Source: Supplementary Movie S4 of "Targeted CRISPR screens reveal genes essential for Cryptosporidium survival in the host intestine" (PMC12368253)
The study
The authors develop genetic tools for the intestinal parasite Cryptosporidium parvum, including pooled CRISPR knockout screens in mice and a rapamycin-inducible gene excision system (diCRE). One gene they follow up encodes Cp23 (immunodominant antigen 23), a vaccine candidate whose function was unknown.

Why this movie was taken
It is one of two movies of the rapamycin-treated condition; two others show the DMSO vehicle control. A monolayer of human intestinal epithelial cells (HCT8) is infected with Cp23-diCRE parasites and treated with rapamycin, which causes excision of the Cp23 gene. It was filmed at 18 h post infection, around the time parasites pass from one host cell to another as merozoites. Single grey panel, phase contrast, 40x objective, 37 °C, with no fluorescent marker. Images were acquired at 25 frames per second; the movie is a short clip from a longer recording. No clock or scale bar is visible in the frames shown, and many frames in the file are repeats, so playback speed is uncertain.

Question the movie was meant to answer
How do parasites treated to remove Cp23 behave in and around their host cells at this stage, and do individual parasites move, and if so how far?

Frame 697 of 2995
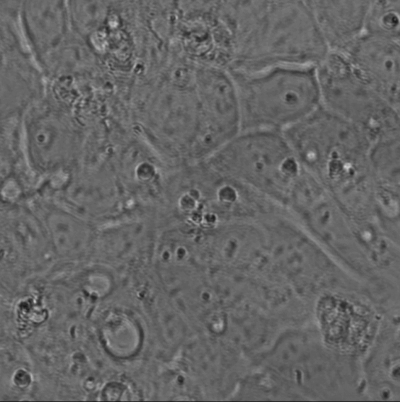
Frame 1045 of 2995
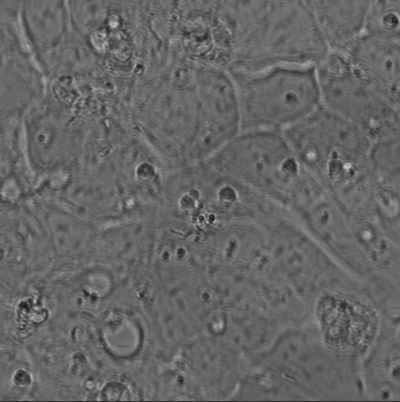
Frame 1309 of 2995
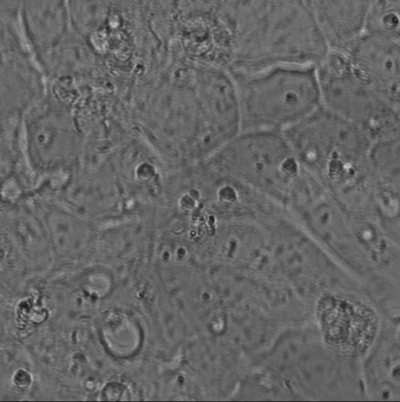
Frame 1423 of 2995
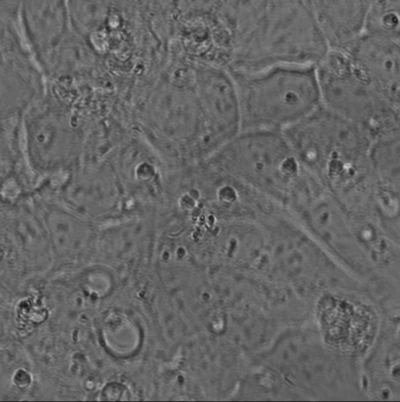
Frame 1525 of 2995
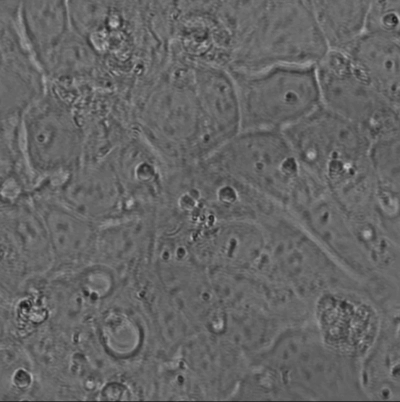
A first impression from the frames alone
Merozoites leave the meront but do not glide away: they tip, turn and wander while most siblings stay clustered. Two bodies clear the knot and then mainly reorient. Their shifts are often oblique or sideways to the long axis, and they pass in and out of focus. They cross near 2306-2443 and part again with no directed run. Earlier track analysis in the notes found displacement resembling a random walk here and directed runs in the DMSO movies. Egress without productive gliding would separate the two steps and fit a role for Cp23 in traction or surface contact. The link to Cp23 remains an inference from few clips.

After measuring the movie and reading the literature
Released parasites tumble instead of gliding away
In this clip of Cryptosporidium treated to remove the Cp23 gene, the two offspring that came free of their parent cluster tumbled and drifted slowly, while four tracked offspring in untreated clips ran off quickly; the source paper already reports and counts this difference.

Not tested here: whether the filmed merozoites lack Cp23, whether wild type plus rapamycin glides normally, and what Cp23 does. Runs were not counted blind, straightness was not duration-matched, and the second rapamycin movie was judged by eye.

Cryptosporidium multiplies inside an intestinal cell as a meront; the meront opens and its merozoites must glide to a new cell. In this rapamycin-treated clip the meront breaks up at about frames 371-471. Two slender merozoites come clear on its left side while several siblings remain in a knot at the last frame. The field is steady to half a pixel.

The first reader's description holds for 2 of 2 freed merozoites. They flip, bend, defocus, cross at about 2246-2436 and part. Median displacement is 3-5 px per 100 file frames, never above 12.7, with no clear step preference for the body axis. The same measurement finds runs in DMSO movies: 4 of 5 tracked fresh merozoites moved 32-61 px per 100 frames, and the fifth did not run. Those tracks were picked because they were visible. Two loose bodies in DMSO movies moved 3-6 px per 100 frames, like the rapamycin ones. The other rapamycin movie shows egress with a lingering cluster and no run by eye.

Several results count against a simple passive picture. Before crossing, both bodies moved outward further than shuffled steps allow (35 and 29 px against limits of 23 and 22). Their turns are more persistent than those of the DMSO loose bodies, and one DMSO run is so curved that its straightness is below every rapamycin track. Axis alignment rests on few steps. So the motion is tumbling plus slow outward drift; flow or crowding is my inference, and weak gliding stays possible. Some DMSO merozoites also stay behind. Timing is uncertain, but the displacement gap stays at least about fivefold if unique frames are counted instead.

Egress separated from gliding is supported at population level by the paper, not by one meront. Its abstract and results say so and cite these movies. Fig. 4j gives about four gliders per meront in DMSO and zero in seven of nine rapamycin events, with no significant distance difference among the few that moved. Wild type plus rapamycin was normal in stage counts. A referee raised the missing Cp23 stain. Related defects are known from malaria GAP45 and Toxoplasma MIC2 mutants.

Verdict: true, and already the source paper's main finding for this gene. What is left is the character of residual motion in two merozoites.

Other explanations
1. Ordinary non-gliders: DMSO movies also have merozoites that stay or float, and 1 of 5 tracked fresh DMSO merozoites made no run; two bodies from one meront could be these (about 20% for this clip; unlikely for the paper's 9 events per arm).
2. Rapamycin or culture condition rather than Cp23: wild type plus rapamycin was normal for stage counts; no gliding count found for it (about 8-10%).
3. Lifted from the surface: the bodies defocus, so lack of contact may prevent gliding. Not tested (about 25% as a contributing cause; compatible with a Cp23 contact role).
4. Weak or slow gliding: supported by outward bias and turn persistence; opposed by absent axis preference, which is based on few steps (about 15%).
5. Playback or repeated-frame artefact: would need an error of at least about fivefold between movies (under 5%). Straightness alone does not exclude it, because durations differ and U is curved.

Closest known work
Nearest: PMC12368253 (opened, source): same finding, same movies, counted over 9 events per arm. What is left as new is only a description of residual motion in two merozoites.
PMC6030552 (opened passages): P. falciparum without GAP45 egresses but does not invade; authors say motion at vacuole rupture may be Brownian and/or osmotic. Same logic; different species, protein and host cell.
PMC5473411 (opened passages): Toxoplasma lacking MIC2 rupture the vacuole but more fail to move out, with normal speed once moving. Similar initiation defect; different species and an adhesin.
PMC9015140 (opened passages): C. parvum life-cycle live imaging, asexual egress at 12.57 h; no mutant gliding assay in the passages read.
PMC5549699 (abstract only): Cp23 carries N-myristate and S-palmitate. PMC3323635 (abstract only): Babesia merozoite gliding.

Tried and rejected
Stage drift: rejected. Fully automatic tracking of A: failed, jumped to B after about frame 1016, so A and B were guided by hand-read positions. Pure random walk: rejected for A and B, not for C and D. Straightness as a clock-free proof: withdrawn, since track durations differ and DMSO U is curved. DMSO R: short, no run (7.8 px net), kept as a count against. Speeds in seconds: not claimed.

